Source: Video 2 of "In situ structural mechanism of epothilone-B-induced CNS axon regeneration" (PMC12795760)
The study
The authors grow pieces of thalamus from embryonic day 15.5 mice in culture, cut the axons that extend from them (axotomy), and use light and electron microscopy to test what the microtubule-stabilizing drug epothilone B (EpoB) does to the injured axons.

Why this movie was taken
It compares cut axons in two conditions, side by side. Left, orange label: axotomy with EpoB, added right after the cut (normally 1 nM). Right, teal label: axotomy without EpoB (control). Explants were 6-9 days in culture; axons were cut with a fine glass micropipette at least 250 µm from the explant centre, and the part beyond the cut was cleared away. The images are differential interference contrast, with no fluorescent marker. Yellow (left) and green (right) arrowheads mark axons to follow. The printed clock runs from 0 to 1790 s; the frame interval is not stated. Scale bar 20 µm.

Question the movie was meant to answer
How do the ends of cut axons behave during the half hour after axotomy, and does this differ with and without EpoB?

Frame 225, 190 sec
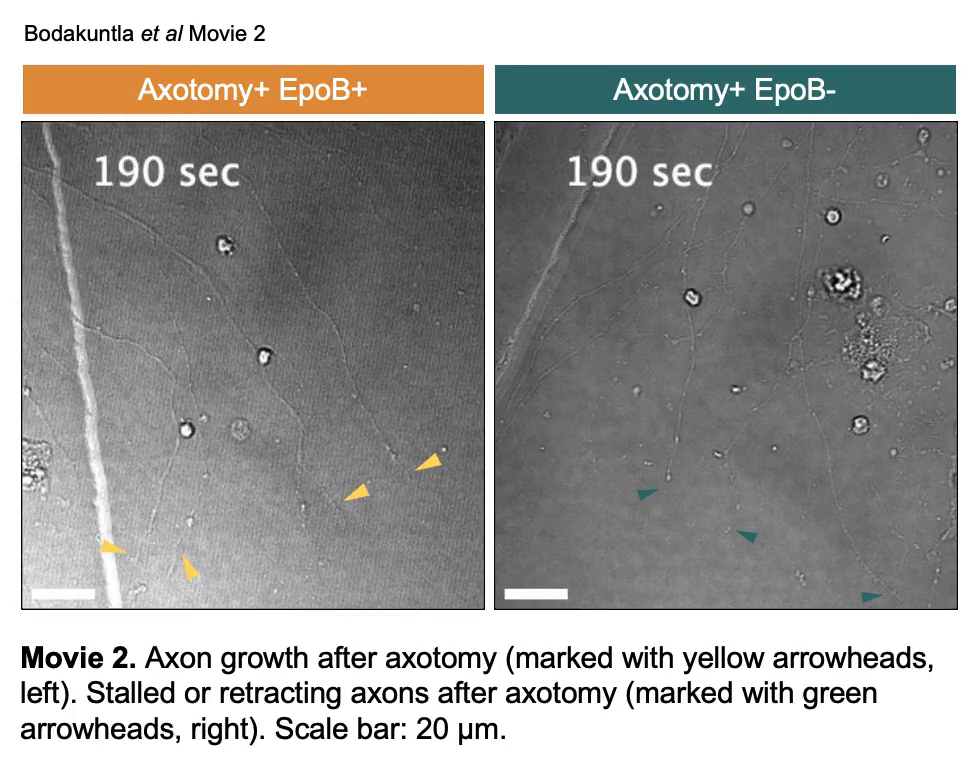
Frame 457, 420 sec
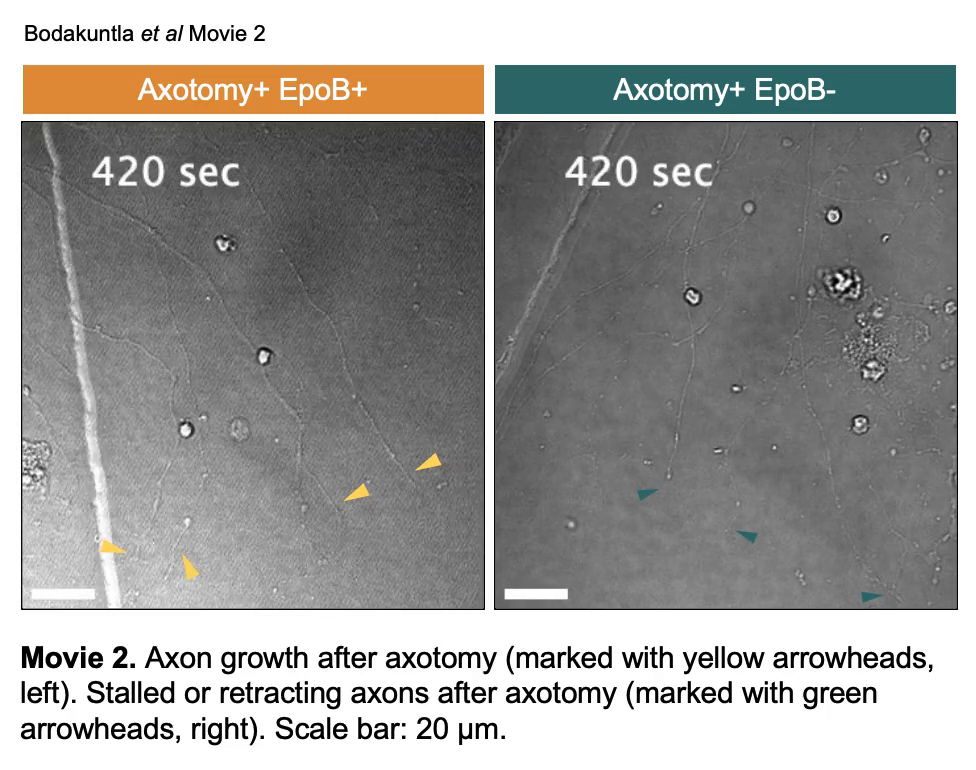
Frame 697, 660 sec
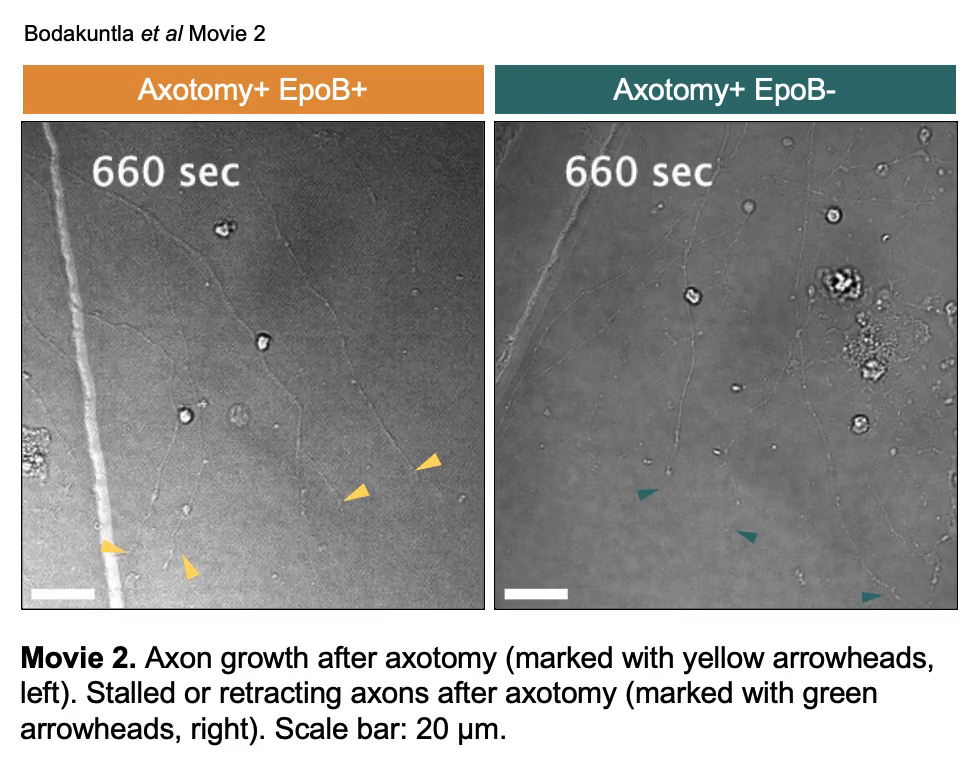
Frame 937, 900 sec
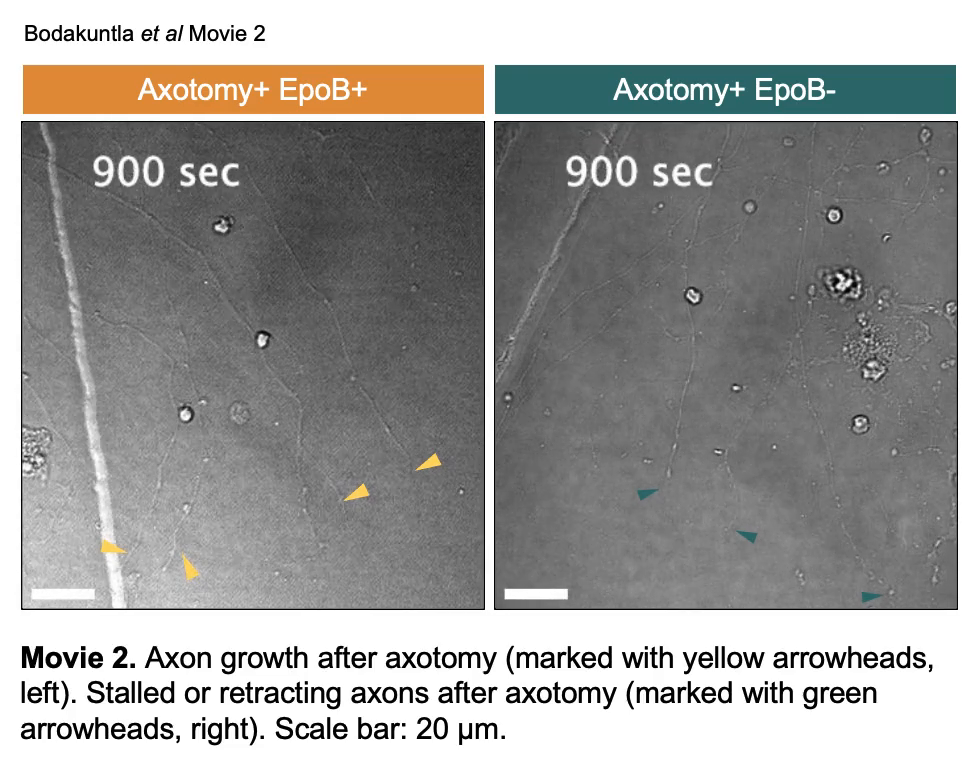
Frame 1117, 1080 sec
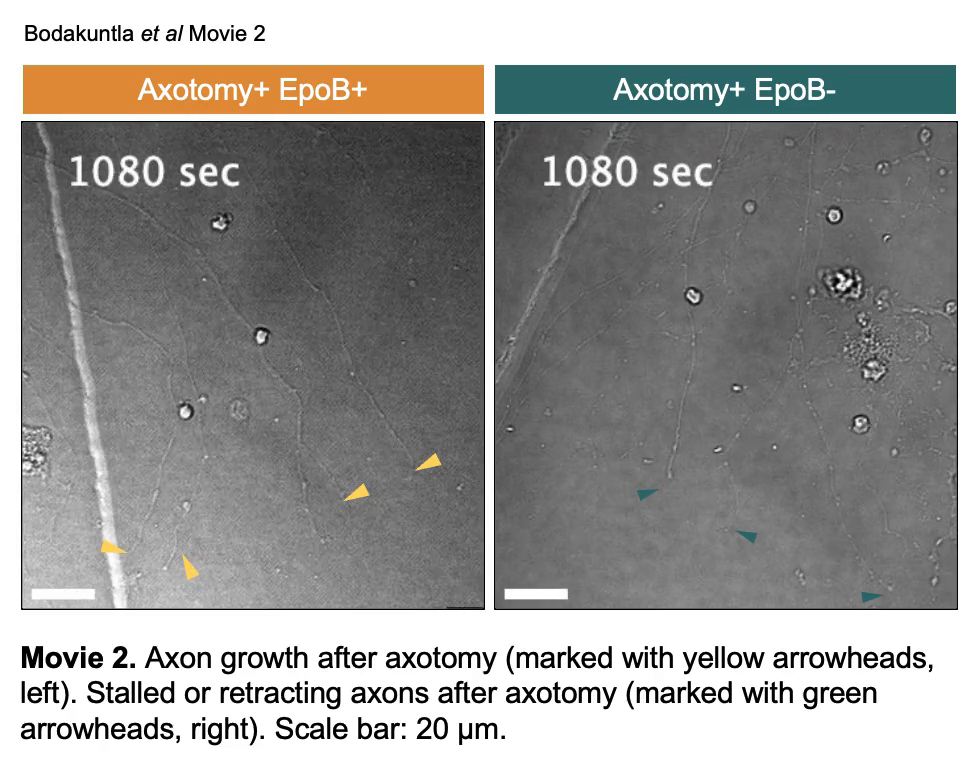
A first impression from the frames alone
A cut end keeps a bead at its tip while it advances. Seen (notes): this tip tapers and moves by 190 s, reaches about 4 µm by 300 s and ends about 8 µm longer, with its small bead travelling at the tip and no broad growth cone resolved. A swollen end after axotomy is usually taken as a sign of stalling, and control ends with swellings do stall or retract here. The same outline therefore accompanies opposite outcomes. Inference: what the bead contains or how microtubules are arranged behind it may decide the outcome, for example bundled microtubules pushing or feeding a compact tip versus disorganized ones in a bulb.

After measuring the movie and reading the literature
Cut axon regrows past its first swelling
In one of four marked axons given a microtubule-stabilizing drug after cutting, the tip grew about 8-10 µm in half an hour with a tiny knob at its end, but a swelling stayed near the starting point while the knob moved away, so one single bead was probably not carried along.

First, the limits: this rests on one tracked axon, in DIC, and the tests that would settle it (membrane and tubulin labels in the first ten minutes, bleaching the first bulb, actin inhibition) cannot be run on this movie. In the main movie 1 of 4 marked EpoB axons shows a lasting knob on an advancing tip; 3 of 4 do not.

The advance of this axon is real. After removing a 5-6 µm upward drift, the tip gains 3.7 µm by 300 s and 9.7 µm by 1780 s, or about 8.2 µm against a debris bead on the same axon. Growth pauses at 450-800 s, resumes near 0.3 µm/min and stops after 1500 s. From about 420 s a knob near 1.1 µm wide occupies the tip, with nothing resolved more than about 1 µm ahead.

The idea of one bead kept at the tip does not fit well. The process emerging beyond the first bead at about 180-300 s is a taper; a clear knob builds at its end by 420-520 s. For the remaining 22 minutes a bead stays around the original position while the knob moves up to 10 µm away. Against this reading, the first bead moves 1.8 µm forward by 400 s before a bead reappears near the start, three maxima are seen at 434 s, and a faint early knob could hide in the bright, fringed background. Splitting of the bead is therefore a serious rival (about 25%).

Small tip beads do occur with opposite outcomes: control 1 keeps one of similar size, retracts 1.6-2.3 µm and stalls. But these beads are near the optical limit and few. Video 8 has one matching EpoB axon, its swelling already behind at the start; Videos 3, 4 and 5 show no leading knob. In all, 2 of 8 EpoB axons match.

The paper supplies most of the biology: bulbs form despite EpoB, growth proceeds without a growth cone, and microtubule shoots push the membrane plug. Stained examples show a thick stump with a thin tubulin-positive extension. Its 'flat' front mentions no knob, and the two-bead sequence is not described in the parts I read. Elsewhere, cut cortical axons regenerate from motile bulbs and lamprey axons advance with simple tips. What is left as new is a minor timing detail.

The reader's inference that microtubule order decides the outcome is plausible but untested here.

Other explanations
(a) First bead splits, part riding forward and part sliding back: for, its 1.8 µm forward shift, three maxima at 434 s and a bead back at 14.7 µm by 460 s; against, the gradual rise of contrast at the taper end. About 25%.
(b) One bead carried throughout (first reader): for, the early forward shift and limited sensitivity to a faint knob; against, a bead present near the start for the last 22 min. It would need the trailing bead to be a new arrival from the shaft. About 10%.
(c) Debris on the membrane: against, gradual appearance on the axon line and over 20 min at its end. About 5%. The larger bead at 0 µm is probably debris and is a different object.
(d) Drift or focus: drift is large but upward, opposite to growth; it does not produce the advance, but adds 1-1.5 µm uncertainty.
(e) Very thin growth cone or filopodia ahead of the knob: not excluded below DIC resolution; nothing resolved beyond about 1 µm. Compatible with (a)-(c).

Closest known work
Nearest: PMC12795760 (source, opened at passages): same bulb stage, then growth-cone-free extension; differs in describing a flat front and a pushed plug, with no live account of two beads.
PMC5779230 (opened at passages): laser-cut rat cortical axons; retraction bulbs are usually motile and some give rise to a new axon. Same: a bulb does not mean permanent failure. Differs: bulbs take 1-3 h, growth cones measured.
PMC7347967 (opened at passages): review; lamprey axons regenerate with simple, filopodia-free tips, bulb-like in some cultures. Same: compact advancing tip. Differs: species, days, neurofilament-packed.
PMC6546251 (not opened, search abstract): model linking vesicle transport/microtubule growth imbalance to dystrophic bulbs.
Left as new: only the minute-scale two-bead sequence, in one tracked axon.

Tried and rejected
Rigid correction from the central beads may overestimate advance by 1-1.5 µm near this axon. The automatic trailing-bead track before about 420 s slipped onto the shaft (10.8-12.7 µm) and was discarded. A 'fast burst' at 180-300 s was dropped because the tracker switches object there. Bead diameter does not separate advancing from stalled tips: EpoB knob 1.0-1.15 µm, control 1.0-1.5 µm, both near resolution. Landmark tracking caught arrowheads and text, ignored.

